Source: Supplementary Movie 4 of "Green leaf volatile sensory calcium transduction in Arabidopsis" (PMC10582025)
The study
The authors expose intact Arabidopsis plants to volatile organic compounds (VOCs) from damaged plants, or to single pure volatiles, and use real-time fluorescence imaging to test whether and how the leaves respond.

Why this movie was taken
It is one of the tests with volatiles from crushed plants; a companion movie uses crushed Arabidopsis leaves as the source. The receiver is a whole, undamaged Arabidopsis plant, about two weeks old (accession Col-0), on an agar plate. It expresses the cytosolic calcium sensor GCaMP3 (green, brighter when calcium rises). Tomato leaves (5 g, cultivar Micro-Tom) were homogenized in liquid nitrogen and put in 1.5-mL plastic tubes close to the plant; the plate was then closed with a clear cover and imaging begun. The position of the tubes is not labelled in the frames seen. Single panel, wide-field fluorescence. The printed clock runs from 0 to 1434 s (216 frames, about 6.7 s apart if evenly spaced). No scale bar is visible in the frames seen.

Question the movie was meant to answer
Does cytosolic calcium in the receiver plant change during exposure to volatiles from homogenized tomato leaves, and if so, when and where?

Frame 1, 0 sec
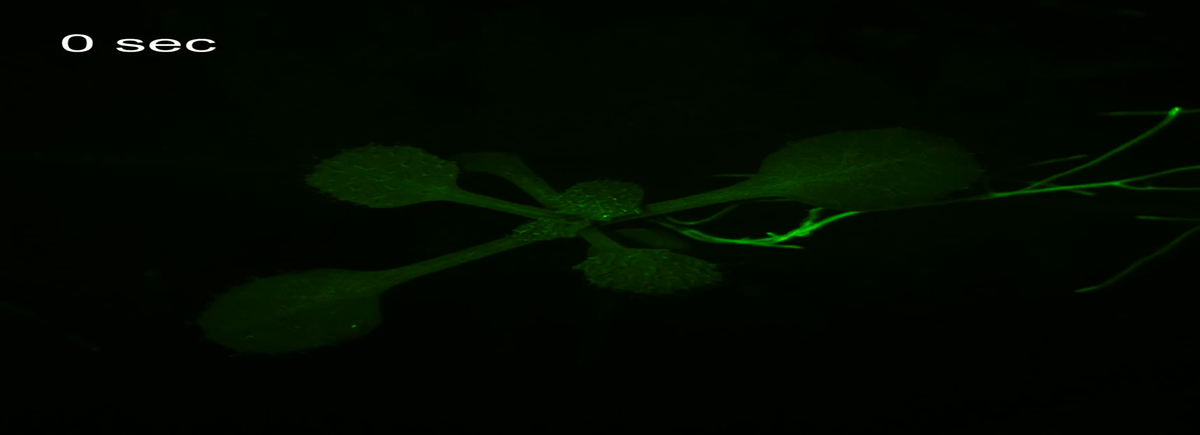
The receiver is an intact Arabidopsis rosette: older leaves on long petioles, younger leaves crowded around the shoot apex, and roots spreading over the agar beside and beyond one older blade. Its cells normally hold cytosolic calcium near 100 nM, while pumps keep far higher concentrations in the cell wall space and vacuole, so opening channels can raise it within seconds. GCaMP3 reports such a rise because calcium-bound calmodulin folds onto its partner peptide and brightens the attached fluorescent protein. Crushed leaves are known to release green leaf volatiles, six-carbon aldehydes and alcohols cut from membrane fatty acids, and tomato probably adds terpenes. The test is whether such vapours, with no wound in the receiver, trigger calcium entry, and which leaves respond first.

The shoot appears to be at rest: the older blades are evenly dim, with no bright patch or front, and the midrib is only faintly distinguishable. The young leaves look slightly brighter and speckled, probably from small, dense cells and trichomes. The roots are brightest, but one frame cannot separate high calcium from stronger sensor expression or the lack of light-absorbing chlorophyll. Because the tubes were placed before imaging, this is an early reference, not a strictly unexposed baseline.

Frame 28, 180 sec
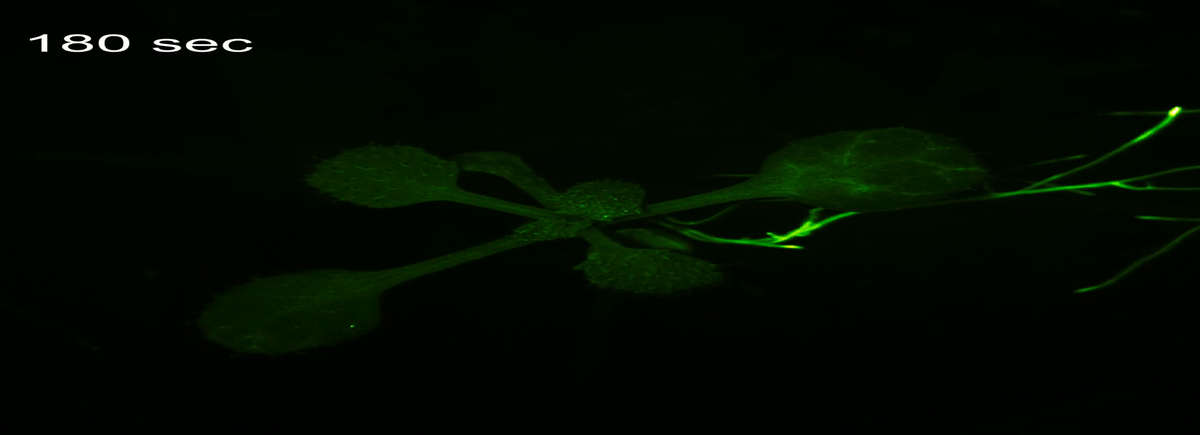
Cytosolic calcium is now rising in the receiver, first in the roots and then in the shoot. The farthest root tip begins to brighten at about 60-80 s and other root tips by 80-120 s; one finer root branch peaks near 146 s and is already falling, so part of the root response is a brief transient. Volatiles might reach root cells quickly because no thick leaf cuticle covers them, but disturbance from closing the plate could also excite them. In a companion movie with crushed Arabidopsis leaves, the roots stay nearly steady over the same time, so closing the plate does not always do this.

The shoot follows in several organs almost together. In the older blade beside the roots GCaMP3 rises from about 145 s and marks patches and a branching, vein-like network by 180 s, so calcium channels have probably opened in cells along the veins, although chlorophyll-poor veins also transmit more fluorescence. Two small, smooth leaves near the shoot apex, probably cotyledons, start at the same time and are about 1.4 times brighter by 180 s, and faint veins appear near the tip of the opposite older blade. The petioles between them stay at rest, so vapour reaching each organ separately is likelier than a signal spreading from one leaf.

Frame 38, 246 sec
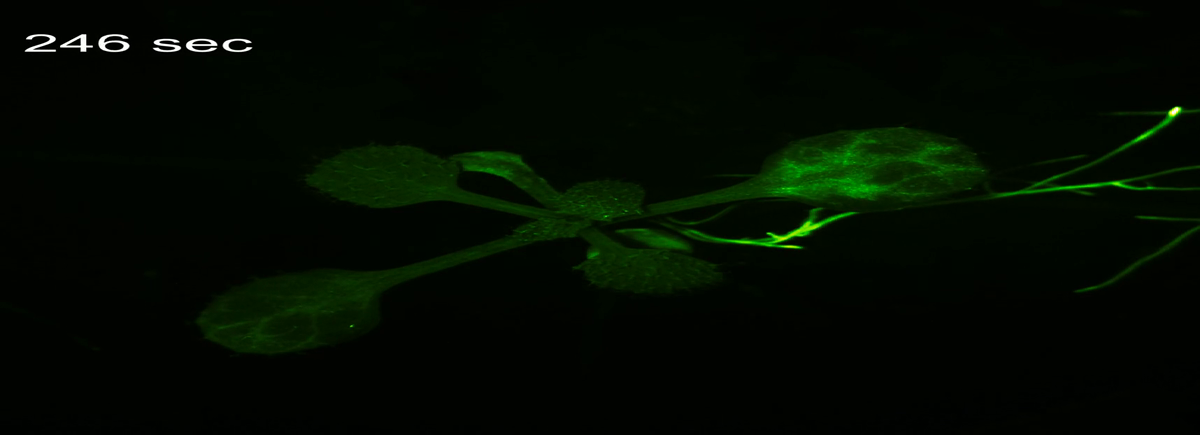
Calcium entry is now strengthening and widening in the older blade beside the roots. GCaMP3 climbs steadily from 180 to 246 s, most in the half nearest the petiole, and signal once confined to a vein-like network fills in between the veins, leaving darker islands of tissue. More cells, probably including mesophyll, are therefore joining, and influx still outpaces the pumps that remove calcium. The gradual, patchy rise fits volatiles accumulating inside the leaf; other work suggests they enter through stomata and partly through the cuticle (PMC9528081), which these frames cannot resolve.

The opposite older blade is about a minute behind: its vein-like network is visible at the end away from the petiole by about 190-206 s, then reaches toward the midrib and base by 246 s. The two small, smooth leaves respond as strongly as the large blades, the brighter one reaching about three times its starting signal. The younger hair-bearing leaves stay near rest. Leaf age or stomatal maturity may affect sensitivity, but so may distance from the tubes. The petioles are still near rest while blades on both sides respond, which favours separate local responses. The roots gain only slightly more, so their earlier rise is levelling off.

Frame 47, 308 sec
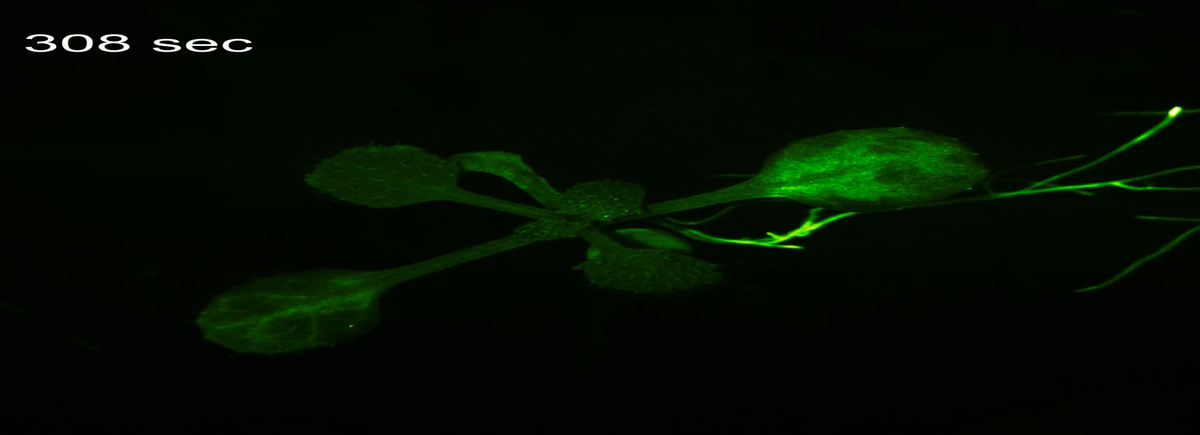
Mesophyll cells now appear to carry much of the calcium response in the older blade beside the roots. GCaMP3 spreads from the vein-like network into the tissue between, so by 308 s the half nearest the petiole is almost continuously bright and the fine distal veins lose contrast because their neighbours catch up. One sharply bounded island stays dim, so sensitivity or vapour access probably still differs between patches of tissue, perhaps through uneven stomatal opening. The petiole end nearest this blade starts to brighten from about 280 s, after the blade.

The opposite older blade repeats the earlier stage roughly 80-130 s later: its vein-like network strengthens from about 266 s and is distinct by 308 s, with little filling between. The same sequence after a delay suggests a shared local mechanism, with vapour arriving later or building up more slowly. The brighter small, smooth leaf peaks near 260 s and then dims slightly while its own petiole brightens, so calcium removal is catching up in its blade as the rise moves into the stalk. The third long-petioled blade, which also bears hairs, brightens faintly along one lateral margin and at its tip. The other young hairy leaves and the roots barely change.

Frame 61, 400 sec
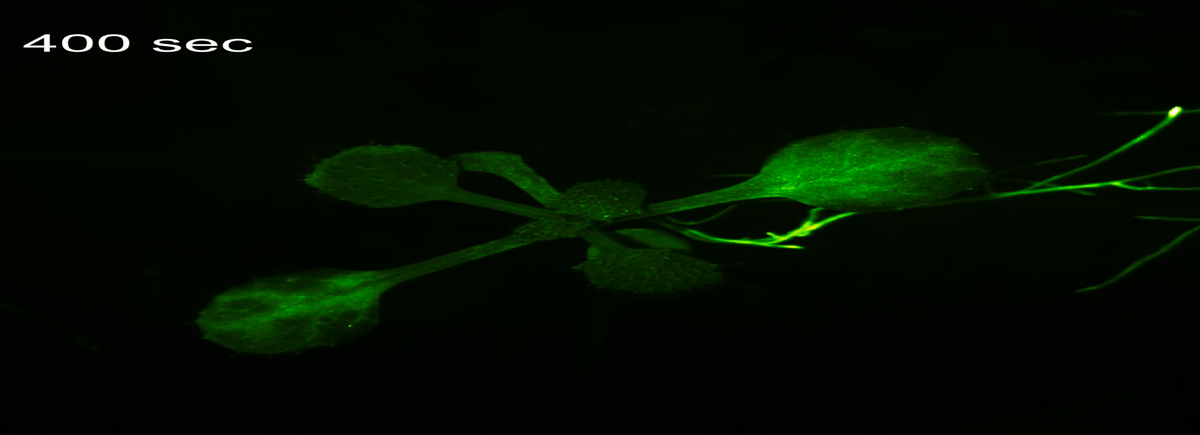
The older blade beside the roots is responding in opposite ways at its two ends. In the half nearest the petiole GCaMP3 still climbs between 308 and 400 s, so calcium entry exceeds removal there. In the distal half the mesophyll peaks at about 340 s and then dims, while the veins hold their level and stand out again by 386-400 s; pumps are therefore probably outpacing entry between the distal veins. The island that stayed dark fills between 342 and 400 s; its cells were late rather than insensitive. A calcium rise also advances down the petiole toward the rosette, reaching its middle at about 400 s, as expected of slow spread from the blade or of later vapour action on the stalk.

The opposite blade is still rising, and its mesophyll now joins between the basal veins. Beside its midrib, a spot appears at 320 s, opens into a ring by about 352 s, and widens and fades by 400 s. Cells at the centre recover while their neighbours rise, so calcium excitation probably spreads from cell to cell over this short range, although vapour diffusing from one entry point, perhaps a stoma, could look similar. The third long-petioled blade brightens more along one margin and at its tip. The youngest leaves and roots barely change.

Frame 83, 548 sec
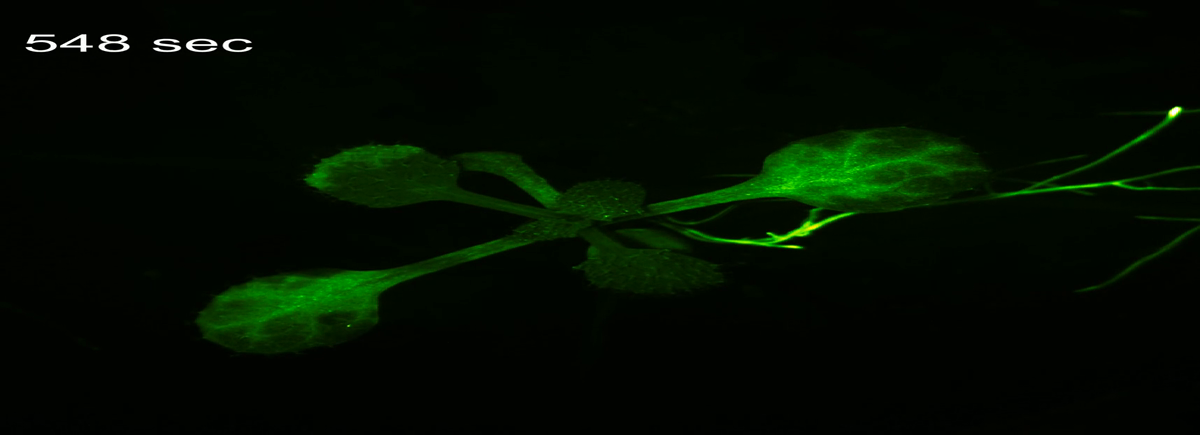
The third long-petioled blade is recruiting cells inward from one edge. Its tip and one lateral margin are active together, and the active band widens from about one seventh to over a quarter of the blade between 400 and 548 s, while the base and petiole stay near rest. A start at tip and edge with a resting petiole argues against a signal arriving from the rosette. Water pores or mature stomata there may admit vapour first, though thin edges could also equilibrate faster, or that side may face the source.

In the opposite older blade, mesophyll cells keep joining: GCaMP3 fills the tissue along the midrib, and the earlier ring is lost in this general rise. In the distal half of the blade beside the roots, mesophyll keeps dimming while the veins hold steady, so vein cells keep calcium high for longer; the half nearest the petiole stays bright. The rise in this blade's petiole reaches the rosette end by about 480-510 s, having taken nearly four minutes to travel down the stalk, and roughly doubles its signal. It stops there: the shoot apex and young leaves do not follow. In the opposite blade's petiole a middle stretch rises as well as the blade end, with a quieter gap between, which looks like separate local responses rather than one travelling signal.

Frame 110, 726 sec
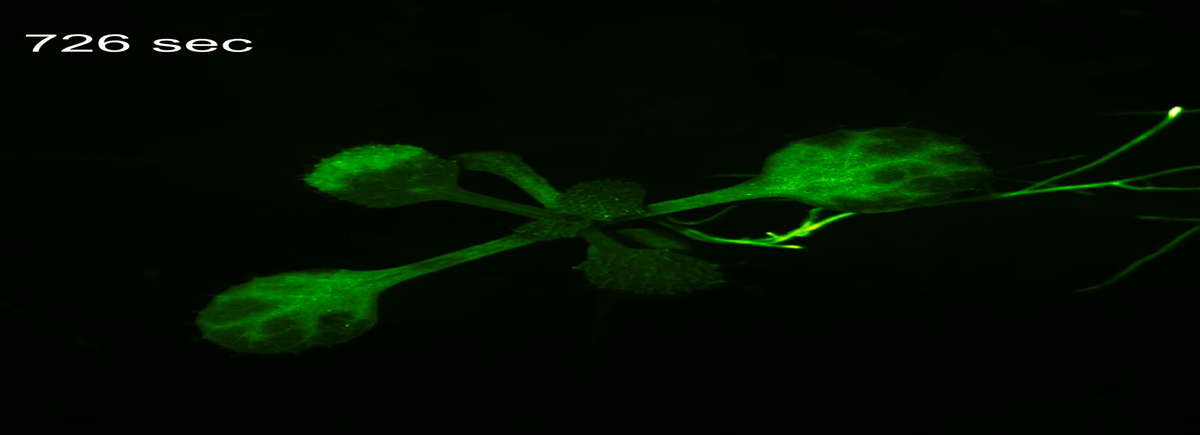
The third long-petioled blade is still recruiting cells from its tip and one lateral margin, and its responding tissue keeps both spreading and brightening. The active band grows from under a third to nearly half of the blade between 548 and 726 s; its inner edge advances toward the midrib throughout, fastest near the tip, and cells already recruited keep gaining calcium. The other side and most of the base stay near rest, apart from a faint spot near the base from about 600 s. A broad advancing edge fits short-range spread between cells or vapour seeping inward, whereas the isolated basal spot needs a separate start, perhaps through open stomata.

In the blade beside the roots, distal veins and islands change little, while in the half nearest the petiole some tissue gains calcium and an equal share loses it, so entry and removal are near balance. One patch there reaches a second, higher maximum at about 690 s, consistent with volatiles still present. The opposite blade peaks at about 700 s; one large distal island in it rose until about 548 s and has since dimmed, so its low calcium follows a response rather than the lack of one. The larger young hairy leaf below the apex brightens faintly along its outer edge by 726 s. The fine roots slowly decline.

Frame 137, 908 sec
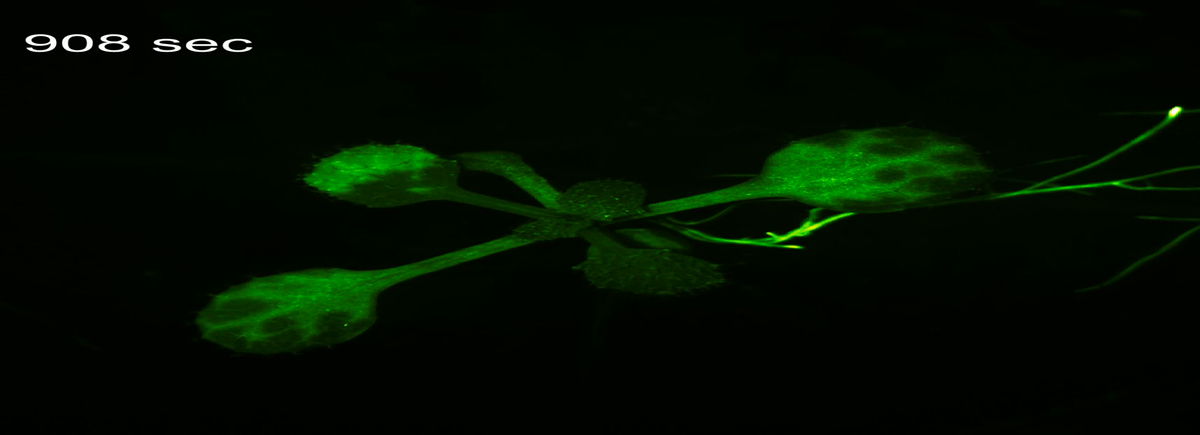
The third long-petioled blade is now recruiting cells in separate patches as well as along the edge of its active band. From about 786 s GCaMP3 brightens in a new patch on the basal side of the band, and by 812 s a small one appears just ahead of the inner edge and is soon absorbed by it. The spot near the base strengthens, while the band's advance slows and its inner part brightens most; at the tip and outer margin calcium has just begun to fall. Foci separated by resting tissue fit volatiles entering at scattered points, perhaps groups of open stomata, better than one wave passing cell to cell, although short-range spread could enlarge each focus.

In the blade beside the roots, calcium now falls through about half of the tissue nearest the petiole, so removal exceeds entry there, while the distal veins stay high around rounded islands of low calcium. The opposite blade also dims near its base and its veins stand out more. One small, smooth leaf begins a second, slower rise, which suggests that stimulus is still present or that its cells have recovered excitability. The larger young hairy leaf brightens weakly along its outer edge, while the shoot apex stays at rest and root signal drifts down.

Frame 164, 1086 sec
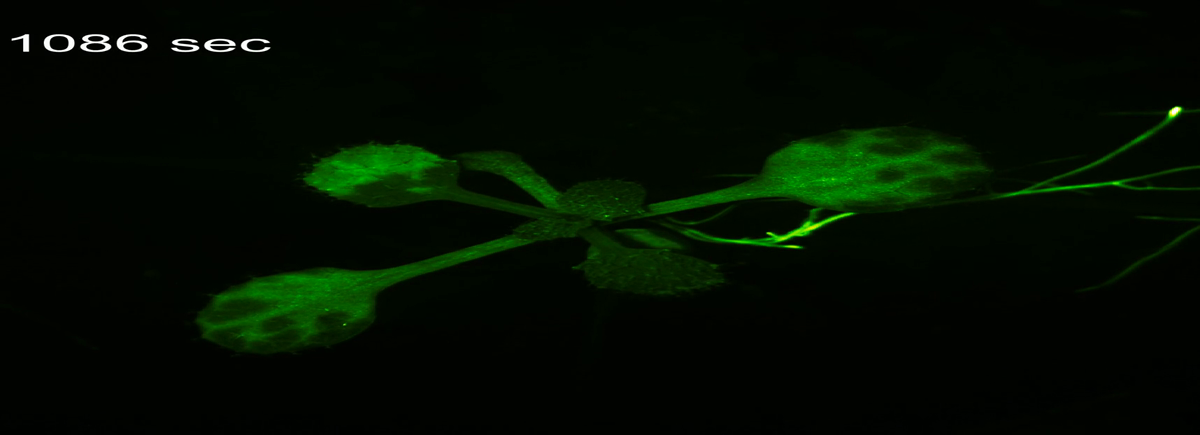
Calcium removal now exceeds entry in the two older blades, while the third long-petioled blade is near its maximum. GCaMP3 dims through most of the basal mesophyll of both older blades by 1086 s, and their above-rest signal falls by about a tenth, leaving low-calcium islands easier to see between still-elevated veins. Bleaching alone is unlikely to explain this, since the finer roots under the same light nearly hold steady and one small, smooth leaf is rising again.

In the blade beside the roots, the rounded distal islands stay low and keep nearly the same borders. Because these cells rose earlier and then recovered, they may be refractory or may remove calcium better than their neighbours, and their stable borders suggest that excitation is not passing freely between mesophyll cells. In the third blade the outer margin dims while the innermost part of the band still brightens slightly, so cells recruited first are also recovering first; the basal focus persists and the inner edge barely advances. In the larger young hairy leaf a weak rise widens along the outer edge and toward the tip, so this leaf is responding late. The shoot apex and smallest leaves stay at rest.

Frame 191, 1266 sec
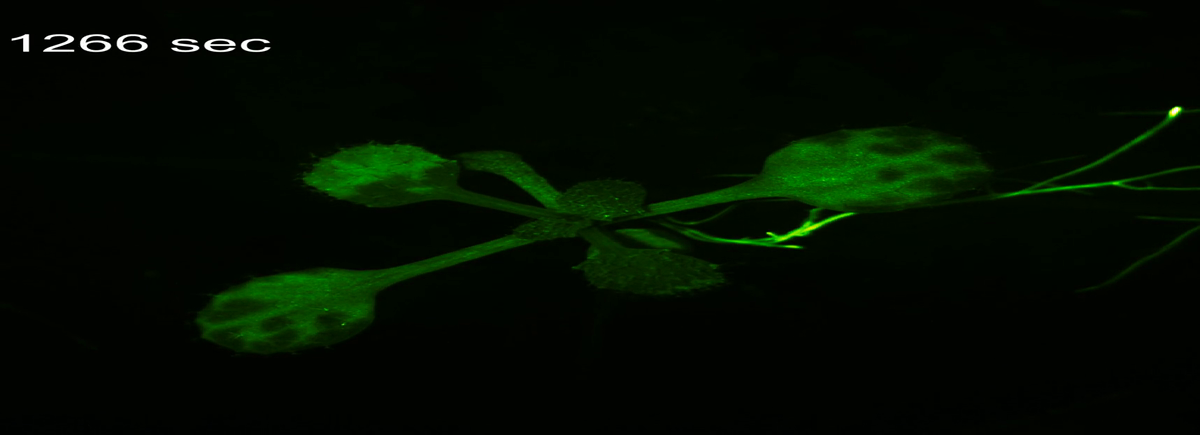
Calcium removal now exceeds entry in all three large responding blades, and little new tissue is recruited in them. The third long-petioled blade, the last of the three to respond, joins the decline: GCaMP3 dims gradually across its active band between 1086 and 1266 s, and its basal focus softens slightly. The band's inner edge stays almost where it was and the tissue beyond remains low, so the response is fading in place, as expected if local entry is weakening.

The two older blades keep losing signal, mainly through their basal mesophyll, and both retain their low-calcium islands, whose contrast shrinks as the surrounding tissue falls. Calcium pumps and exchangers are probably restoring rest as channels desensitize, or as volatiles are depleted or metabolized by the leaf; intact Arabidopsis leaves are known to reduce absorbed hexenal to the alcohol within minutes (PMC3340338), but this movie cannot separate these. Some bleaching may contribute, but the finer roots stay nearly steady, and calcium is still rising in two places: weakly along the outer edge of the larger young hairy leaf, and in a small, smooth leaf approaching a second plateau. Calcium remains well above the early reference in the blades, so recovery is incomplete after about 20 minutes.

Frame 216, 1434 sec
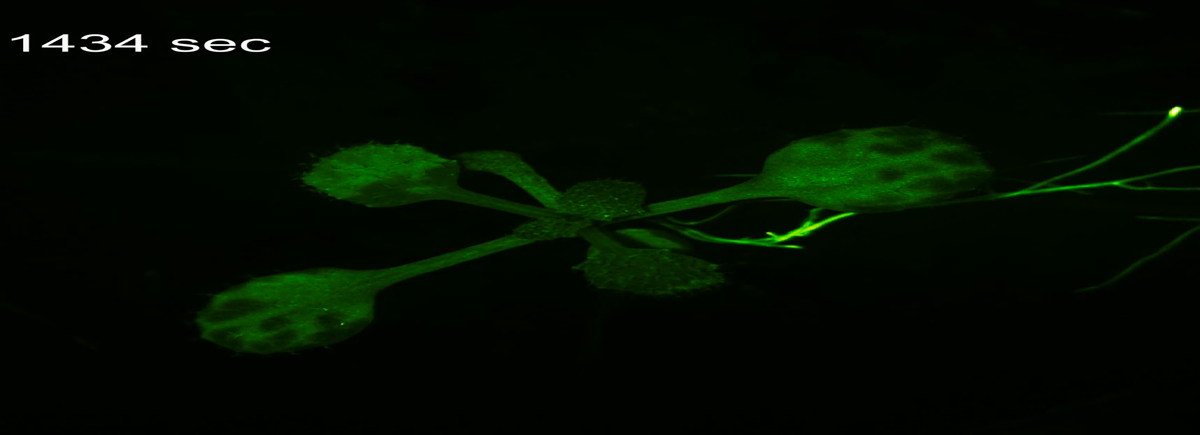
Calcium removal keeps its lead over entry in the large responding blades. All three decline together: GCaMP3 dims gradually across the third long-petioled blade's active band from 1266 to 1434 s, so the contrast with its low-calcium side softens while the border between them stays put, and both older blades fade by a similar amount, mostly in their basal mesophyll, keeping their low-calcium islands. Such a slow decline, without a retreating front, fits entry weakening locally, although bleaching may account for part of so small a change. The larger young hairy leaf ends with a weak, late rise along its outer edge, and the small, smooth leaves hold a second plateau.

The plant therefore ends with calcium still raised in three blades that responded one after another, each retaining about three-fifths of its peak rise, while the shoot apex and smallest leaves never joined. That favours local responses to airborne signals over a signal passed between leaves, but attributing them to tomato volatiles needs a no-volatile control, which this movie lacks.

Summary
Calcium stays low in resting plant cells because pumps and exchangers move it out of the cytosol; when channels open, it enters and GCaMP3 brightens. In this intact rosette the root tips brightened first (from about 60-90 s), then levelled off. The older blade beside the roots and the two small, smooth leaves, probably cotyledons, began at about 145 s; in the blade, veins led and the tissue between them joined by 308 s. The opposite older blade repeated this sequence from about 180-200 s, starting at its distal end. The third long-petioled blade began along one margin and at its tip at about 240-310 s, and its active band widened inward, with scattered patches, until about 908 s. A younger hairy leaf joined weakly along its outer edge from about 700 s; the shoot apex did not. The blades peaked in turn and declined from about 730-900 s onward, yet kept about three-fifths of their peak rise at 1434 s. A slow rise passed down one petiole (about 280-510 s) but stopped at the rosette, so separate local responses, probably set by vapour arrival and leaf sensitivity, fit better than a signal relayed between leaves.

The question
Yes, cytosolic calcium rises in the undamaged receiver. Comparing 0 with 308 s shows the rise in the roots, the small smooth leaves and the older blade beside the roots, with the opposite blade started and the third blade's edge just beginning. By 548 s the opposite blade is strongly active and the third blade's edge has clearly joined; 1086 s shows three responding blades, and 1434 s shows incomplete recovery. The movie answers when and where clearly, but whether tomato volatiles are the cause only partly. It has no volatile-free control, no clear pre-exposure baseline and no marked tube position. Companion movies help: when one leaf alone was exposed to the green leaf volatile Z-3-hexenal, the other leaves and roots stayed nearly flat for about 20 minutes, so imaging light alone is an unlikely cause; with crushed Arabidopsis leaves the roots hardly changed early, so the early root rise here remains unexplained.

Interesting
First, islands between veins stay low in calcium with nearly fixed borders from 908 to 1434 s, although several rose and then recovered earlier, at 340-400 s in one blade and near 548 s in the other. Vapour had therefore probably reached them, and a refractory state or stronger removal is likelier than closed stomata. The pattern is clear, the cause uncertain. Giving a second pulse, with stomatal aperture imaged alongside calcium, would test this.

Second, a spot beside the opposite blade's midrib opened into a ring and faded (320-400 s). This may be short-range cell-to-cell spread, or vapour diffusing from one entry point. I am confident of the ring, less of its cause. Faster, magnified imaging with channel blockers, or in glutamate-receptor-like channel mutants, could separate these.

Third, the younger hairy leaves respond late, weakly or not at all, so competence may develop with age. Against this, the third blade is also hairy, and in the companion movie with crushed Arabidopsis leaves a young hairy leaf was among the first to respond. Distance from the tubes is therefore at least as likely. Confidence is low. Uniform vapour delivered to leaves of known age, with a ratiometric sensor and a direct calcium stimulus as a positive control, would test this.

